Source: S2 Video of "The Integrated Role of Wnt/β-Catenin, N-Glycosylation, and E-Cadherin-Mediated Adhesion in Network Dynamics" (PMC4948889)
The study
The authors build a numerical model linking Wnt/β-catenin signalling, protein N-glycosylation and E-cadherin adhesion, and test it in MDCK (dog kidney epithelial) cells with added Wnt3a and/or ICG-001, an inhibitor of β-catenin-dependent transcription.

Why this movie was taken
It is one of four scratch-wound conditions (with or without Wnt3a, with or without ICG-001). This one has Wnt3a conditioned medium (50%) and no inhibitor (DMSO vehicle only). The MDCK II-G cells express GFP-tagged E-cadherin, a cell-cell adhesion protein, shown in grey. After about 3 days of treatment the confluent monolayer was scratched with a 200 µl pipette tip, washed and imaged. Single panel, spinning-disk confocal, 10X objective, field placed at the wound edge; the dark cell-free area at the left of the first frame is the scratch. One frame every 30 min; clock in h:min, 00:00 to 14:30. Scale bar 100 µm.

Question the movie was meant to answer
How do the edge and the cells of the sheet behave over time after scratching when Wnt3a is present, in speed, direction and coordination?

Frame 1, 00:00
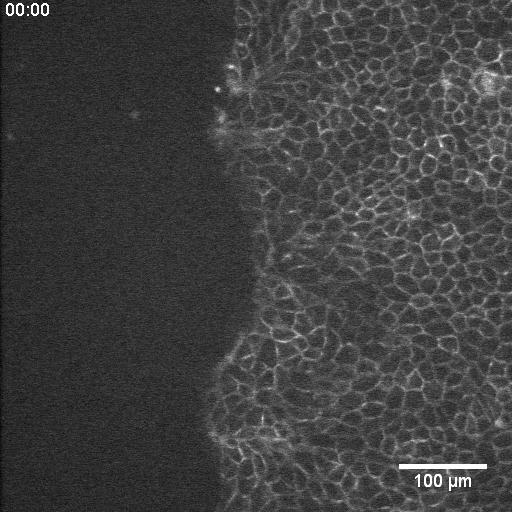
These MDCK cells form a kidney epithelial sheet held together by E-cadherin, which binds its partner on the neighbouring cell and connects through β- and α-catenin to actin. These junctions keep the sheet cohesive and also transmit pulling forces, so cells at a free edge can crawl outward and draw followers with them. Wnt3a stabilises β-catenin, which can then drive transcription. The study links this to N-glycosylation, which in other work weakens E-cadherin junctions when extensive. With β-catenin-dependent transcription uninhibited, the movie asks whether the Wnt-treated sheet advances as a coordinated unit or loosens as it moves.

At the first frame the sheet is still a cohesive monolayer: E-cadherin-GFP outlines nearly every cell in a continuous honeycomb, with cells roughly 20 µm across away from the wound. Three days of Wnt3a have therefore not dissolved the junctions, though one condition cannot show whether they are weaker. The margin is uneven, and no clear leader cells extend from it. Near the upper margin, some cells are drawn out toward one point beside bright, blurred clumps, probably tissue torn or bunched by the tip. Elongation here may thus reflect mechanical damage or recoil; a still frame cannot establish migration.

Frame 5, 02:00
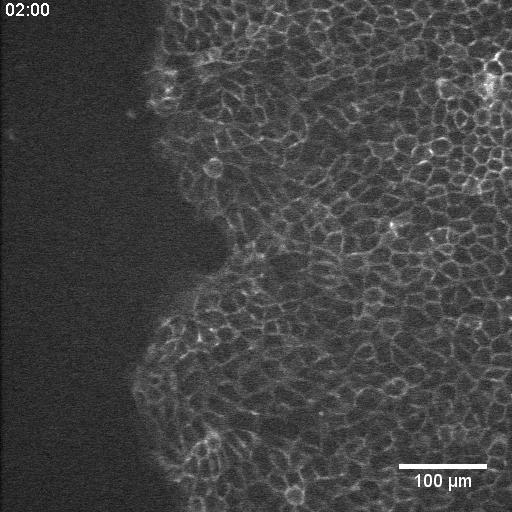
The wounded sheet is now migrating as a connected epithelium, with two broad fronts closing faster than the bay between them. Both fronts moved within the first half hour and kept a fairly even pace, gaining roughly 70 to 90 µm in two hours against about 30 µm in the bay. A faint rim beyond the outermost junctions of the lower lobe is probably lamellipodia.

Displacement fades with depth: a bright junction cluster in the middle of the sheet followed by only 20 to 25 µm, while the compact cells farthest from the wound barely moved. Cells between therefore spread and elongate, suggesting that traction at the front stretches followers through E-cadherin contacts. Their dimmer outlines could reflect flattening as much as E-cadherin loss. No cells visibly break away. Scattered rounded cells, probably mitotic, keep their E-cadherin rings. The upper converging cells have relaxed, consistent with scratch damage, and the tissue there advances.

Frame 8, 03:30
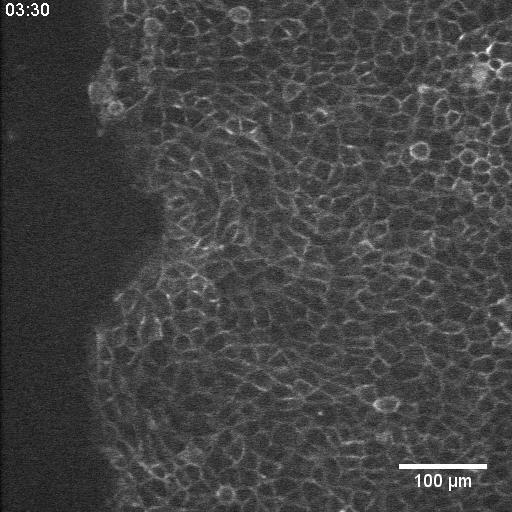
The sheet is straightening its front: the lagging bay now closes fastest, reversing the earlier pattern. The bay gained only about 10 to 15 µm in the first half hour, then roughly 30 µm in each of the next two, while the lower lobe slowed and gained roughly 45 to 55 µm overall. The upper front kept a fairly steady pace of around 40 to 45 µm/h.

Cells flanking the bay may be hauling its margin forward through shared junctions, and contractile actin along the concave edge could help, but E-cadherin-GFP shows neither force nor actin. Motion also reaches deeper: the mid-sheet junction cluster advanced about 30 µm in 1.5 h, faster than before, and drifted sideways. The farthest compact cells, nearly still until 02:00, have now begun to creep, at roughly 10 µm/h. Recruitment has thus spread back through the whole visible sheet, with speed still falling with depth. Coordination permits local flow.

E-cadherin still outlines cells up to the margin, and none detaches. A rounded cell near the bay narrowed and lost its ring, probably by dividing, so proliferation may accompany migration.

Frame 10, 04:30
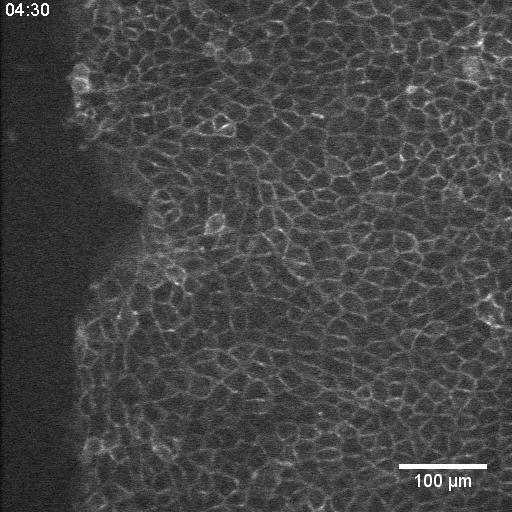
The MDCK sheet keeps advancing as one connected epithelium, but the bay's catch-up has faded: its tip gained only about 20 to 25 µm this hour, roughly matching the fronts beside it. Front cells on the bay's upper flank have spread a faint sheet, probably lamellipodia, up to about 40 µm beyond the nearest E-cadherin outlines, narrowing the bay from the side. Active crawling thus probably contributes to its closure alongside any hauling or actin contraction. The trailing flank of the lower lobe is also drawing level, straightening the edge there.

Cells just behind the edge eased from about 36 to 30 µm/h, while the deep sheet held the slow creep it had already reached, about 10 to 15 µm toward the wound this hour. Recruitment therefore persists but did not strengthen, and the compact deep cells look at most slightly wider, so any stretch reaching them is small. One deep rounded cell gave way to a close pair, probably by dividing, while another rounded up near the bay. The rounded cells at the upper margin move with the front, and junctions remain continuous behind it.

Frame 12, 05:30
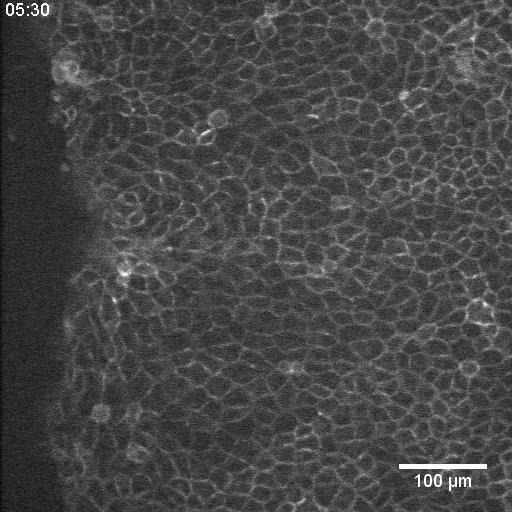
The migrating sheet is pulling its margin straight again: the bay's apparent fade at 04:30 was only a lull. Its tip gained roughly 20 µm in the first half hour and at least 35 µm in the second, while the nearby fronts advanced only about 15 to 20 µm over the whole hour. The bay's depth has therefore nearly halved. A rosette of cells at its margin travelled about 40 µm with its arrangement intact, so these neighbours move as a unit. Farther back, a bright-junction cell group moved toward both the wound and the bay, a convergent flow that fits crawling at the margin plus pulling through E-cadherin contacts.

The rounded cell near the bay divided into two daughters, which at 05:00 shared a bright E-cadherin interface, probably a newly forming junction; by 05:30 that brightness has faded and ordinary polygonal outlines lie there. Both probably remain within the sheet, so division does not break its cohesion. A separate pair farther from the bay keeps a bright shared border throughout. Other cells have newly rounded, including one beside that pair and one just behind the lower front, probably entering mitosis. Deep landmarks moved only about 10 to 13 µm.

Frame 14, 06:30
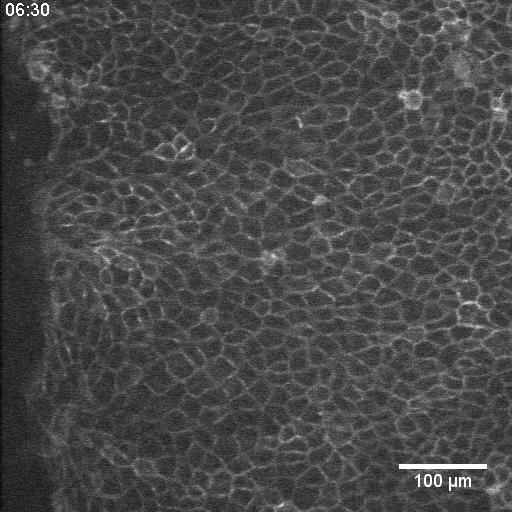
The MDCK sheet has almost erased its bay. The bay margin advanced about 25 to 30 µm in each half hour, against roughly 20 to 30 µm over the whole hour along most of the neighbouring fronts, and now lies level with them. This fits the earlier picture of margin crawling helped by tension along the concave edge, though E-cadherin-GFP reports neither directly. If curvature drives the difference, this part should now slow.

The rosette held together only for a while: its cells have stretched toward the wound and lost their ring arrangement. Cells at the old bay tip are also drawn out, and the bright junctions behind it moved only about 20 to 25 µm, so stretching probably covers part of the new area. Even so, E-cadherin outlines stay continuous. The pair with the bright shared border, which lies away from the old bay and is not the pair born beside it, travelled about 30 µm toward the wound and former bay. Its border was already bright at 04:30, so here brightness is lasting rather than a brief sign of a new junction. Two rounded cells lost their rings, perhaps dividing. Deep landmarks again moved only about 10 µm.

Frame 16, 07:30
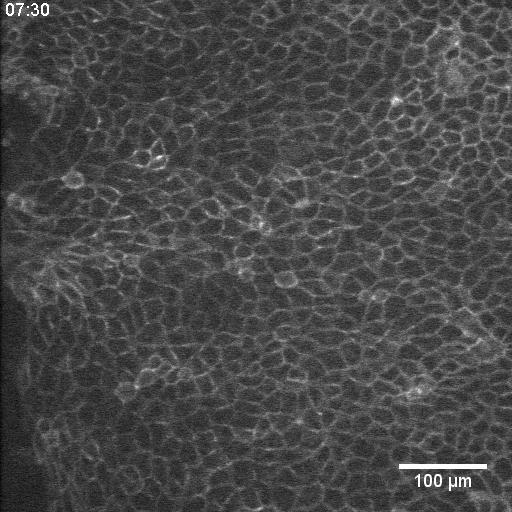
The former bay has overtaken its immediate neighbours: it is now a blunt protrusion between a lagging pocket and the lower front, and its tip has reached the field edge, so its speed is now a minimum. The uppermost front got there first, by about 07:00, so the protrusion leads only the parts beside it. The tip did not clearly slow as it flattened, gaining about 20 to 25 µm in the first half hour and at least 20 µm in the second, while most of the lower front gained about 10 to 30 µm and its lowest stretch only about 5 µm. This weakens the idea that concave-edge tension alone drove closure and favours active crawling.

Elongated cells still lead here with continuous E-cadherin outlines. A cluster with a bright internal junction moved about 30 µm toward the protrusion with its arrangement intact, so the convergent flow continues. Between protrusion and upper clump, a lagging pocket has opened, with large, faintly outlined cells probably flattened by spreading.

Mid-sheet landmarks moved about 20 µm and the deepest about 10 µm or less. Several cells rounded, and some then lost their rings or gave close pairs, probably dividing within the moving sheet.

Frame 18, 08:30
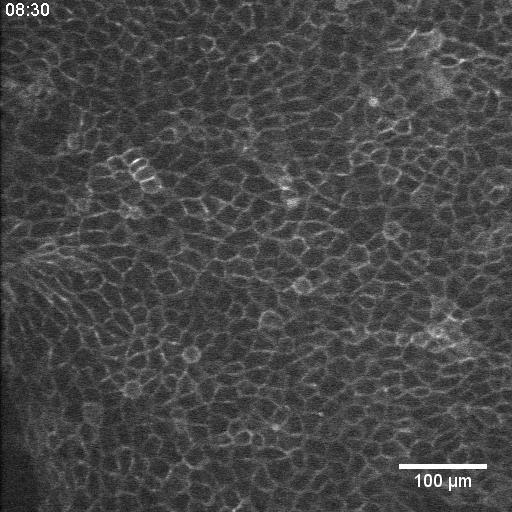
The MDCK sheet is now moving as a deeper unit: the pull, or released crowding, has probably spread backward. The deep sheet roughly doubled its pace, from about 11 to 20 µm/h, so it now keeps up with the middle. Deep bright-junction groups shifted roughly 15 to 30 µm toward the wound, while some mid-sheet cells moved only about 11 to 14 µm. The flow therefore remains uneven.

Near the former bay, cells below the protrusion have stretched into a curved fan converging on its tip, with E-cadherin outlines still continuous. This alignment suggests tension focused there, although convergent flow could also produce it and any leaders now lie outside the field. Cells have largely filled the lagging pocket, and the upper part of the lower front has reached the field edge. Only the lowest margin clearly remains, and it is slow, gaining about 8 to 10 µm.

The travelling cluster has rearranged into a compact file with two bright interfaces. One is the old bright border, which has lasted since at least 04:30; the other is new and may be a young junction, though lineage is uncertain. Elsewhere a rounded cell gave way to small neighbours, probably daughters, and several others have rounded.

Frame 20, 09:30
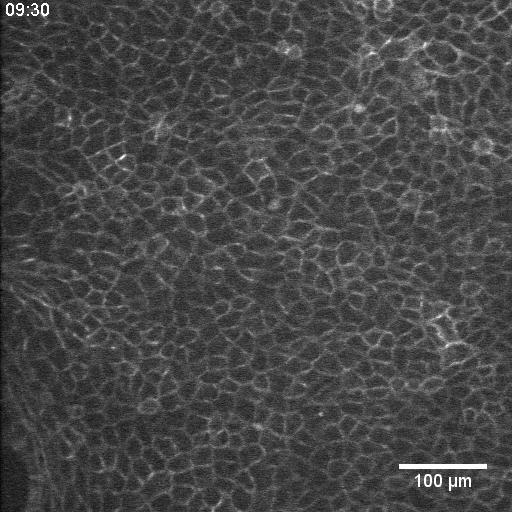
The MDCK sheet keeps flowing toward the wound, and its slowest edge is starting to move again. The lowest visible margin gained about 10 to 15 µm, slightly more than in the previous hour. Just behind it, long, thin E-cadherin outlines have aligned parallel to the edge, extending the fan that runs to the protrusion, so the tissue there looks stretched along its margin. Sideways pull from the protrusion could cause this, as could a tensile band along the edge; actin is not labelled. The point of convergence also shifted roughly 20 µm toward the lower front, while some cells deeper in the fan look more polygonal, probably relaxing.

The deeper recruitment persists but is patchy: landmarks in the upper deep sheet moved about 15 to 20 µm, steadily, whereas a bright-junction group lower down barely advanced and now surrounds a narrow, sharply outlined cell.

The newer of the travelling file's two bright interfaces has dimmed, consistent with a maturing junction, while the older one stays bright. A deep pair with a bright shared border appeared, probably a recent division, but its fate is unclear. The two rounded cells behind the lower front lost their rings. No cells visibly detach.

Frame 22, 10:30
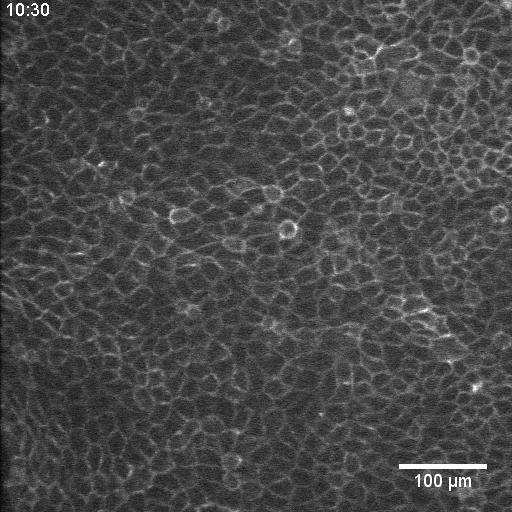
The MDCK sheet has carried its last visible margin across nearly all of the remaining gap. The lower front gained at least about 20 to 25 µm, roughly twice the previous hour, leaving at most a thin cell-free sliver at the field edge. Its crawl has therefore quickened, and the sheet behind it and behind the former bay moves with it, in places at 30 µm/h or more. Narrow outlines parallel to that edge are still there, so the strain along the margin has not clearly relaxed, although the fan beside it has shortened and many cells behind it are polygonal; its most stretched cells may simply have left the field.

Behind it, flow continues unevenly. The travelling file's bright interface moved about 20 µm, mostly in the second half hour, whereas an upper deep landmark moved only about 12 µm. The deep bright-junction group that had lagged is now stretching: its upper end shifted about 20 µm toward the wound while its lower end barely moved, so its cells are probably shearing or rearranging.

Several mid-sheet and deep cells have newly rounded with bright E-cadherin rims, probably entering mitosis, yet surrounding junctions stay continuous.

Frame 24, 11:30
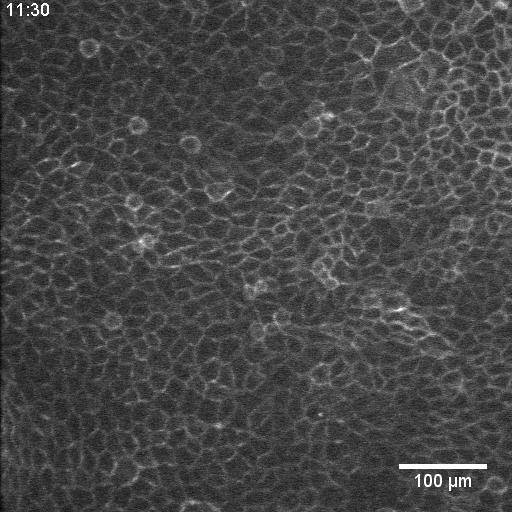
The MDCK sheet's flow has redistributed rather than quickened as a whole: the upper part of the sheet nearer the wound sped up, from about 18 to 25 to 32 µm/h, the part behind the lower front eased from about 25 to 20 µm/h, and the sheet-wide pace stayed near 20 µm/h. It also shears more strongly within its deep region. The travelling file's bright interface moved about 30 µm toward the wound, and a bright spot in the upper deep sheet about 20 to 25 µm, yet a junction vertex only some 70 µm away moved under 5 µm. Large, flat cells lie beside that vertex and widened slightly, perhaps absorbing the strain. The deep bright-junction group shifted about 25 µm at its upper end, and its lower end now follows by about 15 µm. Its long, nearly parallel junctions suggest sliding neighbours that keep their E-cadherin contacts.

A brightly ringed mid-sheet cell gave way to two small adjoining cells within 30 min, then to small polygonal outlines, probably a division reintegrating into the sheet. Several cells nearer the wound have newly rounded.

The wound margin is out of view. Narrow, margin-parallel outlines persist at the lower front, so the tissue there probably remains under strain.

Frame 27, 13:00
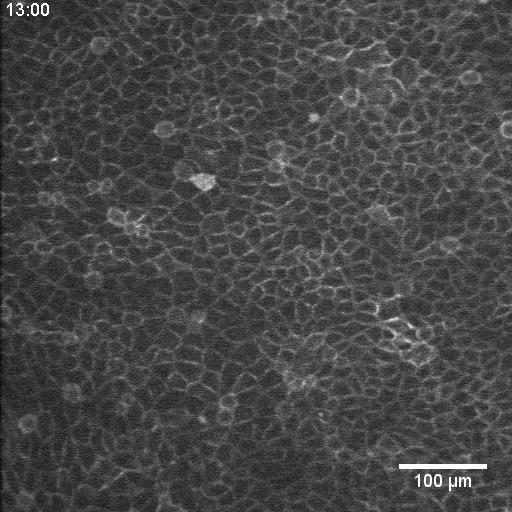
The MDCK sheet is slowing near the wound while movement passes to deeper cells that had lagged. The travelling file's bright interface covered only about 23 µm in 1.5 h, with shorter steps each half hour, and a bright spot in the upper deep sheet advanced about 15 µm and then stopped. The large flat cells behind it instead sped up, moving roughly 30 µm, so the gap I described as shearing is closing again. Delayed pull through E-cadherin contacts could explain this. Falling traction ahead is another possibility, perhaps from meeting the opposite edge, which lies out of view.

The deep bright-junction group has exchanged its long parallel junctions for compact polygons, so its cells have probably relaxed or swapped neighbours.

In mid-sheet, a cell, probably the one with a bright corner junction, filled with GFP within 30 min. It may be dying or being extruded, though its neighbours remain connected. Small paired rounded cells nearer the wound suggest continued division.

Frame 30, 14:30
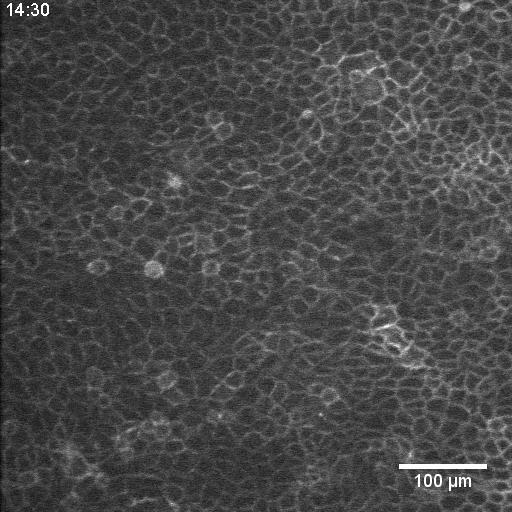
The MDCK sheet has not come to rest: movement has picked up again nearer the wound while the deep cells slow, so the slowing I described at 13:00 was at least partly temporary. The GFP-filled mid-sheet cell and a bright junction ahead of it each travelled about 30 µm toward the wound, with longer steps in the last hour. The large flat deep cells and bright-junction group moved only about 5 to 12 µm. Renewed traction ahead is possible, but the front is out of view.

The filled cell shrank from a polygon to a compact, dimmer body, strengthening the case for death or extrusion. It rides with the flow and no hole opens, so neighbours probably close around it through E-cadherin contacts. Another cell narrowed, then rounded with diffuse GFP within an hour; it could be entering mitosis or starting the same fate. Overall, this Wnt3a-treated sheet remains connected, but its coordination is local and episodic.

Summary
Wounded MDCK cells advance as a cohesive epithelium: margin cells probably crawl on lamellipodia, and E-cadherin junctions carry their pull to followers. From 00:00 to 04:30 the two leading fronts gained roughly 150 to 180 µm, about 35 to 40 µm/h, while the bay between them lagged. From about 02:30 the bay caught up in bursts, lay level by 06:30 and by 07:30 protruded to the field edge beyond its immediate neighbours; the uppermost front reached that edge by about 07:00. The lowest front slowed to about 5 to 10 µm/h between 06:30 and 08:30, then quickened and crossed nearly all of the remaining field by 10:30.

Motion spread backward with a delay. The deep sheet moved about 5 µm/h before 02:00, about 10 µm/h until 07:30, about 20 µm/h in the next hour, then faded to about 5 µm/h at the end. Cells nearer the wound slowed from about 35 to 14 µm/h by 13:00, with a partial late recovery. Cells stretched, converged, sheared past neighbours and relaxed into polygons, yet one bright interface, traced from 04:30 to 14:30, rode about 225 µm toward the wound. Many cells rounded and some probably divided within the sheet. One GFP-filled cell shrank after 13:00, probably dying or extruding. E-cadherin outlines stayed broadly continuous, and no cell visibly crawled away alone.

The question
The movie answers clearly for this condition until about 07:30, while most of the edge is visible, and partly thereafter. The Wnt3a-treated sheet moves persistently into the wound. Its margin advances fast but unevenly (00:00, 04:30), the bay overtakes its neighbours (06:30, 07:30), and deep cells accelerate late (07:30 to 08:30), with a local revival in the upper deep sheet at 11:30 to 13:00. Neighbours often travel together, but files, shear and alternating speeds make coordination local and episodic. Late front speed and wound closure cannot be judged. In the companion movies, one field each, the gap narrowed over the first 4 h at about 42 µm/h without Wnt3a or inhibitor, against about 36 µm/h here, and at about 20 µm/h with ICG-001, with or without Wnt3a. These fields thus show no speeding of the edge by Wnt3a and a slower edge with inhibitor, but replicates are needed to say what either caused. Junction strength, glycosylation and β-catenin activity are not reported.

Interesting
First, the former bay passed its immediate neighbours by 07:30 instead of clearly slowing as it flattened. Crawling focused there may outlast any concave-edge tension. The local overshoot is clear, the cause uncertain. Wounds of defined curvature, with actin imaging, traction maps and Rac or myosin inhibition, would separate these.

Second, a deep group with bright junctions, visible by 04:30 and probably the same one at 14:30, stayed bright while its cells stretched and rearranged. Its cells may express more GFP, retain more E-cadherin or carry more tension. I am moderately sure of its identity. Total E-cadherin staining, FRAP and laser cuts could distinguish these.

Third, the large, faintly filled deep cell, moderately securely followed from 00:00, lies among much smaller neighbours at 14:30. It could be polyploid, flattened, or part of a fluid-filled dome, which MDCK sheets can form. I am unsure which; nuclear staining and z-stacks would tell.

